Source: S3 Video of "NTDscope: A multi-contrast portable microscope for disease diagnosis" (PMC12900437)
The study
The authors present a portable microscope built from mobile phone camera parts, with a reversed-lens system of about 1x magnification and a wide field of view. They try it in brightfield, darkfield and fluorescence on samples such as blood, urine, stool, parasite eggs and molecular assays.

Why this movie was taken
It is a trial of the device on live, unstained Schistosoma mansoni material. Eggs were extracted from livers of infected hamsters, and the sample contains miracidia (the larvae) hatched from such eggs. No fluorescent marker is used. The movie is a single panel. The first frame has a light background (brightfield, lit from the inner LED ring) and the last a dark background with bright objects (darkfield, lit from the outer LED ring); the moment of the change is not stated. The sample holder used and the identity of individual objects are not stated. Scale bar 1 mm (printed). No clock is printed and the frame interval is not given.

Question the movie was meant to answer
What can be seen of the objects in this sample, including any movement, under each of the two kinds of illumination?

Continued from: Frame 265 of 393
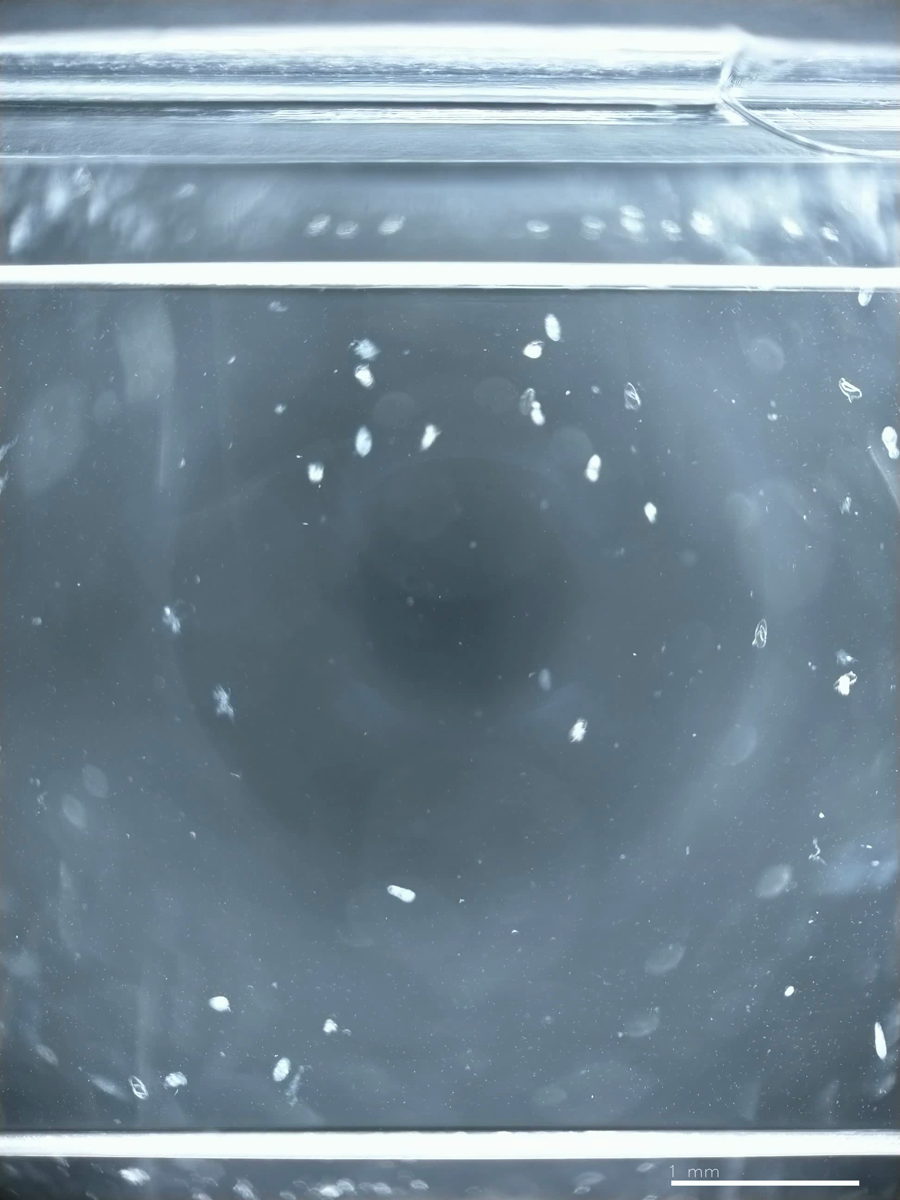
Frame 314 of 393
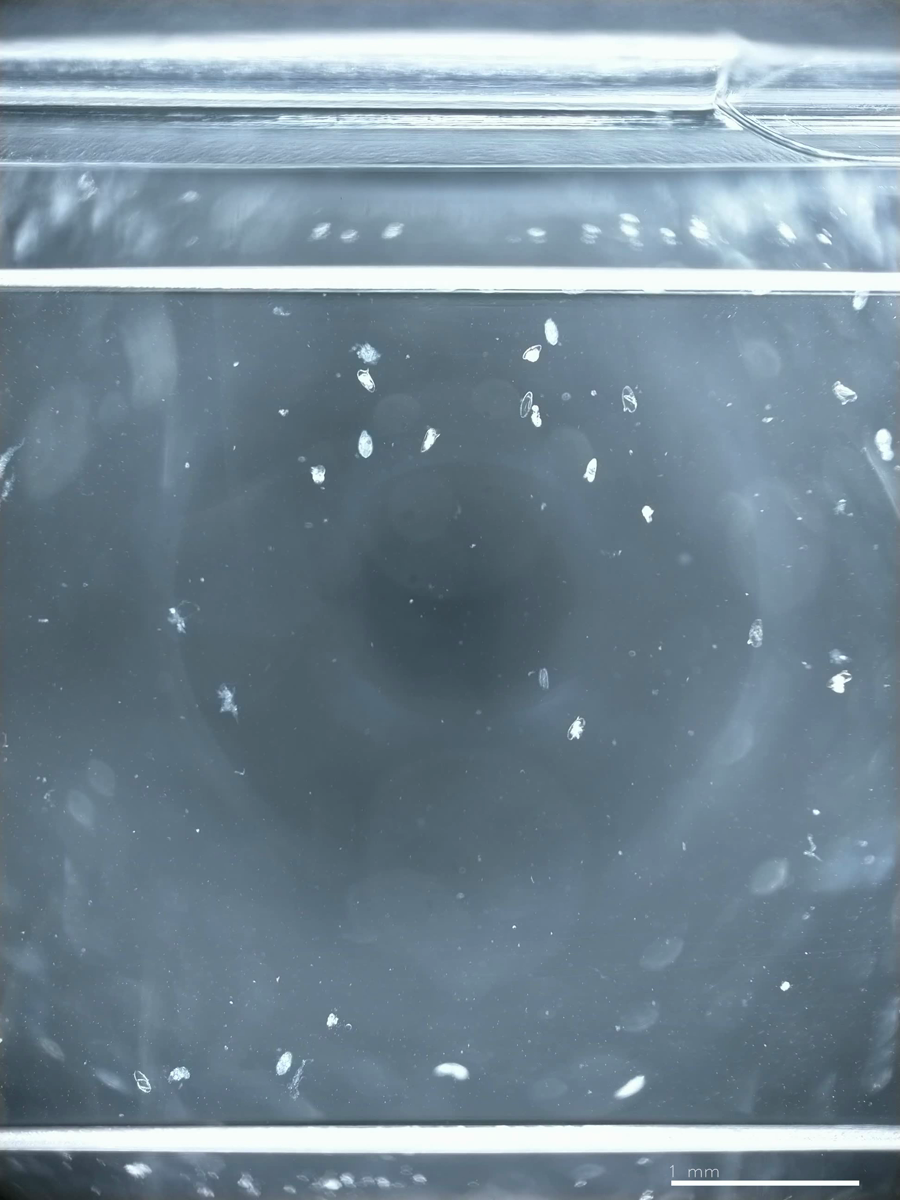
The miracidia keep cruising and winding, and the open-fluid larva carries its loop to the far edge. At its first sharp reversal it rounds up and nearly stalls, moving only 0.01–0.02 mm per step for about three frames. Its trailing end looks blurred behind a sharper front, so part of the rounding is probably a tilt in depth; it then lengthens and swims off almost the way it came, mostly at 0.05–0.07 mm per step. Near the far edge the same larva bends strongly and swings through a tight loop: it covers about 0.45 mm in eight frames but gains only about 0.1 mm, as muscular steering with continued thrust would produce.

The compact larva stretches out and speeds up slightly, from about 0.105 to 0.125 mm per step, so contraction had cost it little thrust. It runs into the far edge; what is probably the same larva backs off from the wall for a few frames, rounds up there, and disappears at the wall again. A straight larva has since emerged beside the wall, new or returning.

Resting bodies stay put. Refocusing shows several with bright contents inside a partly clear shell, perhaps shrunken or degenerating embryos, yet two outlined bodies near the opposite side now look patchy or filled. Outline alone is therefore weaker evidence of an empty shell than I suggested.

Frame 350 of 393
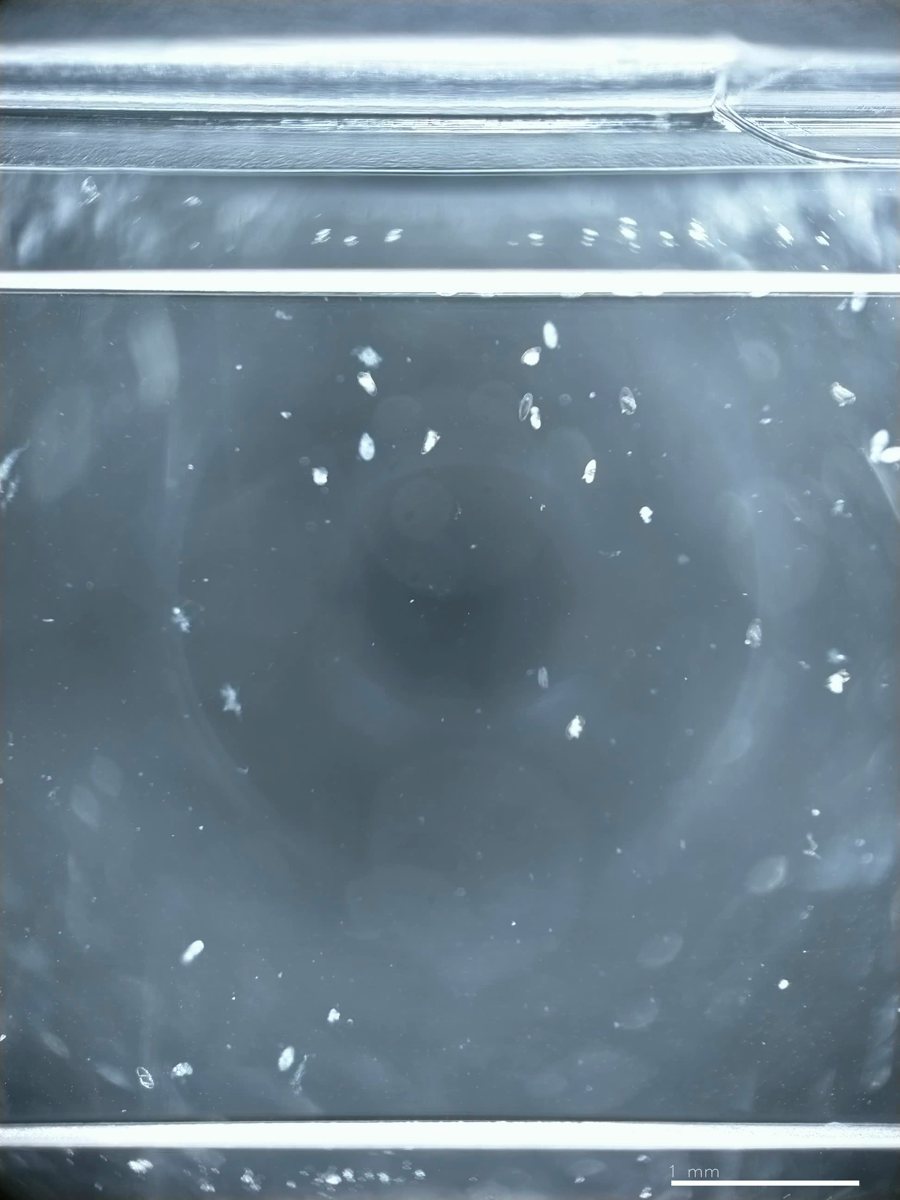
The two miracidia beside the far edge separate into the same two search styles. The straight one curves into open fluid and crosses to the opposite wall, about 4 mm in 30 or so frames, mostly at 0.11–0.13 mm per step, slowing to about 0.08 only around its bend. Its course runs over or very near a patchy resting oval, which stays in place, so a difference in depth probably let it pass. It is then lost near the opposite wall.

The bent larva hooks tightly beside the far edge at first, gaining only about 0.2 mm net in six frames. It then straightens, follows that edge at up to 0.09 mm per frame, swings roughly at right angles and swims inward at 0.04–0.07. Redirected ciliary thrust with muscle steering would explain this; wall contact may have contributed.

Another probable larva has entered at the chamber's side and lies almost touching a resting oval; attachment cannot be judged. Softer focus, not biology, blurs the resting eggs' contents.

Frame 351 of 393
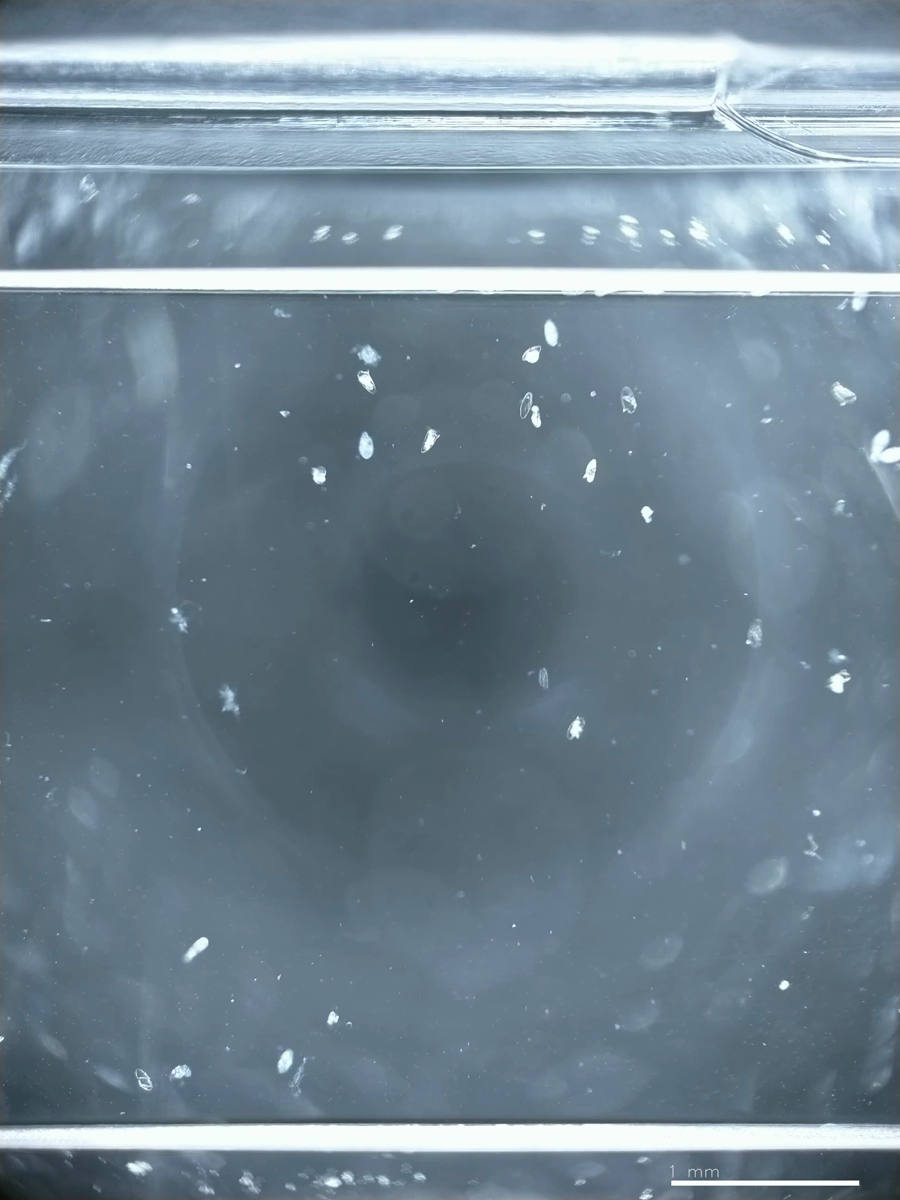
The resting bodies are better supported as eggs here, while the one clearly swimming larva continues inward slowly. Sharper focus brings out small pointed projections near one end of at least three resting ovals, where *S. mansoni* carries its lateral spine. Torn shell edges could look similar, so this is probable rather than certain. Beside them, one thin clear oval is probably an empty shell, and several others hold bright material within only part of the shell, as shrunken or degenerating embryos would. These details come from refocusing, not from a change in the eggs, and the slight outward spread of all bodies is the same effect.

The larva that left the far edge gains only about 0.03–0.04 mm on its neighbours and looks slightly longer, consistent with weak ciliary thrust as its body extends, though focus may contribute. The probable larva touching an oval at the chamber's side has not measurably moved, which cannot distinguish rest from attachment.

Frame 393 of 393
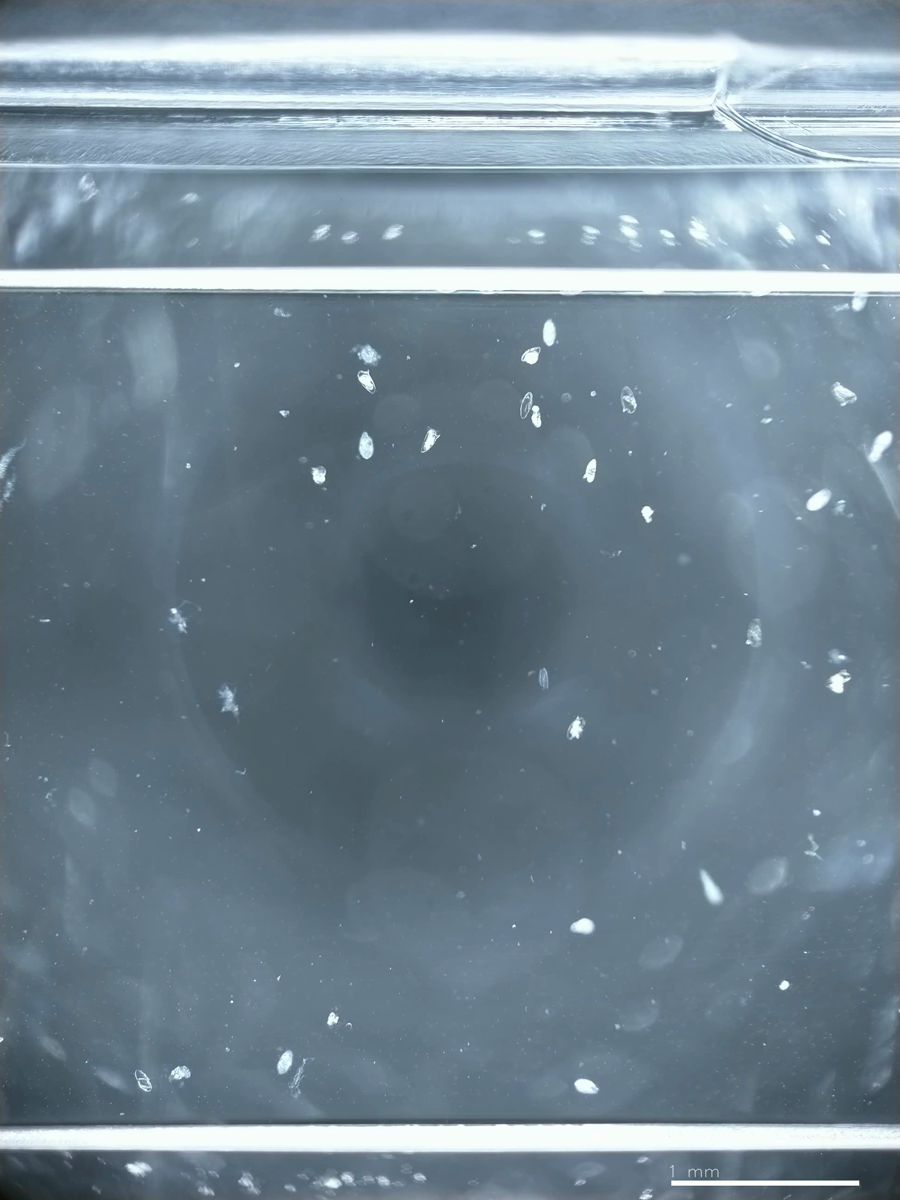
Four miracidia are now under way, including the probable larva that lay against a resting oval. It parts from that oval and creeps inward at about 0.015–0.02 mm per frame, so it was not permanently attached; the oval stays filled and in place, giving no sign of hatching. Its pace matches the earlier creeper, which may have returned. A second slow larva emerges beside the far edge, at roughly 0.025–0.04 mm per frame.

A fast larva, perhaps the one lost near the opposite wall, reappears there, turns and heads inward at about 0.09–0.12 mm per step. It slows to about 0.05 while its course bends and it looks rounded, then regains 0.11–0.12 as it lengthens. The open-fluid larva holds about 0.06–0.07 mm per step, slows to 0.02–0.04 as its axis swings, then resumes at about 0.05. Some of its apparent bursts are skipped moments, since several larvae lengthen their steps together. Changing ciliary thrust plus muscle steering remains likely, with tilting possible. The resting eggs and debris never follow, and the differing courses show no clear shared light response.

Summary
The *Schistosoma mansoni* miracidium is a non-feeding larva that hatches in fresh water and is known to swim with cilia, on stored glycogen, to find a snail. Here larvae swim among passive eggs, shells and liver debris. By frame 27 two fast larvae and two slow ones travel on different headings, and by frame 78 at least four fast ones do, while neighbours hold still, so no shared current carries them. The record skips moments: in roughly a quarter to a third of steps all moving larvae double their distance together. Allowing for this, fast larvae cruise at about 0.09–0.14 mm per single step and turn at walls or in open fluid. One winding larva cruises near 0.06 and repeatedly slows, bends and re-extends, most clearly in frames 107–113 and 183–283. Slow creepers keep to about 0.01–0.02 mm per frame. Swimming continues through the change to darkfield (frames 104–107), with no startle and no common heading by frame 393. Ciliary thrust with muscular steering probably explains these paths, but cilia and muscles are unresolved. No hatching was seen. If cruising is near the 2.2–2.4 mm per second measured for fresh larvae [PMC3040701], the movie lasts very roughly 20–30 seconds.

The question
The movie answers this partly. Movement is clear under both illuminations: swimming separates live miracidia from passive bodies in brightfield (frames 1–103) and in darkfield (frames 105–393). Brightfield shows larvae and oval bodies only faintly, because unstained tissue absorbs little. Darkfield adds scattering detail once exposure settles: filled bodies, outlined or partly filled ovals, ragged debris and fine specks (frames 117, 265, 393), plus probable egg spines when focus sharpens (around frames 212 and 351). Overexposure around frames 104–107 hides bodies, and focus alters apparent contents. Identity remains uncertain for motionless bodies. Cilia are never resolved. Real speeds cannot be given without the frame interval, and uneven frame spacing means one long step is not evidence of a sprint.

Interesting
1. Larvae differ about seven- to tenfold in pace. The first creeper kept its slow speed from frame 1, at the wall and after leaving it, until it left view. This makes drag at that wall an unlikely cause and points to weak ciliary thrust, perhaps from age, depleted glycogen, damage or early transformation. In other work, activating p38 MAPK slows miracidia strongly and hastens shedding of the ciliated plates [PMC3040701]. The difference is clear; its cause is a guess. Following larvae of known age while measuring glycogen and ciliary beat would test it.

2. Shape and speed are linked, but not rigidly. The winding larva is slower when shorter (rank correlation about 0.6–0.7) and slightly wider too, which favours contraction over tilting alone. Yet the compact larva in frames 258–266 kept about 0.10–0.12 mm per step while almost round, only slightly slower than when it lengthened. Muscle contraction and ciliary thrust may be controlled separately. I am moderately sure, but tilting and focus contribute, as the blurred tail near frame 281 suggests. High-speed imaging from two angles would decide.

3. Resting eggs look varied: filled, partly filled or nearly empty, perhaps mature, degenerating or hatched. Confidence is low to moderate, since focus changed some appearances. Fixed-focus darkfield followed by high-magnification imaging, viability staining and hatching counts of the same eggs would test it.

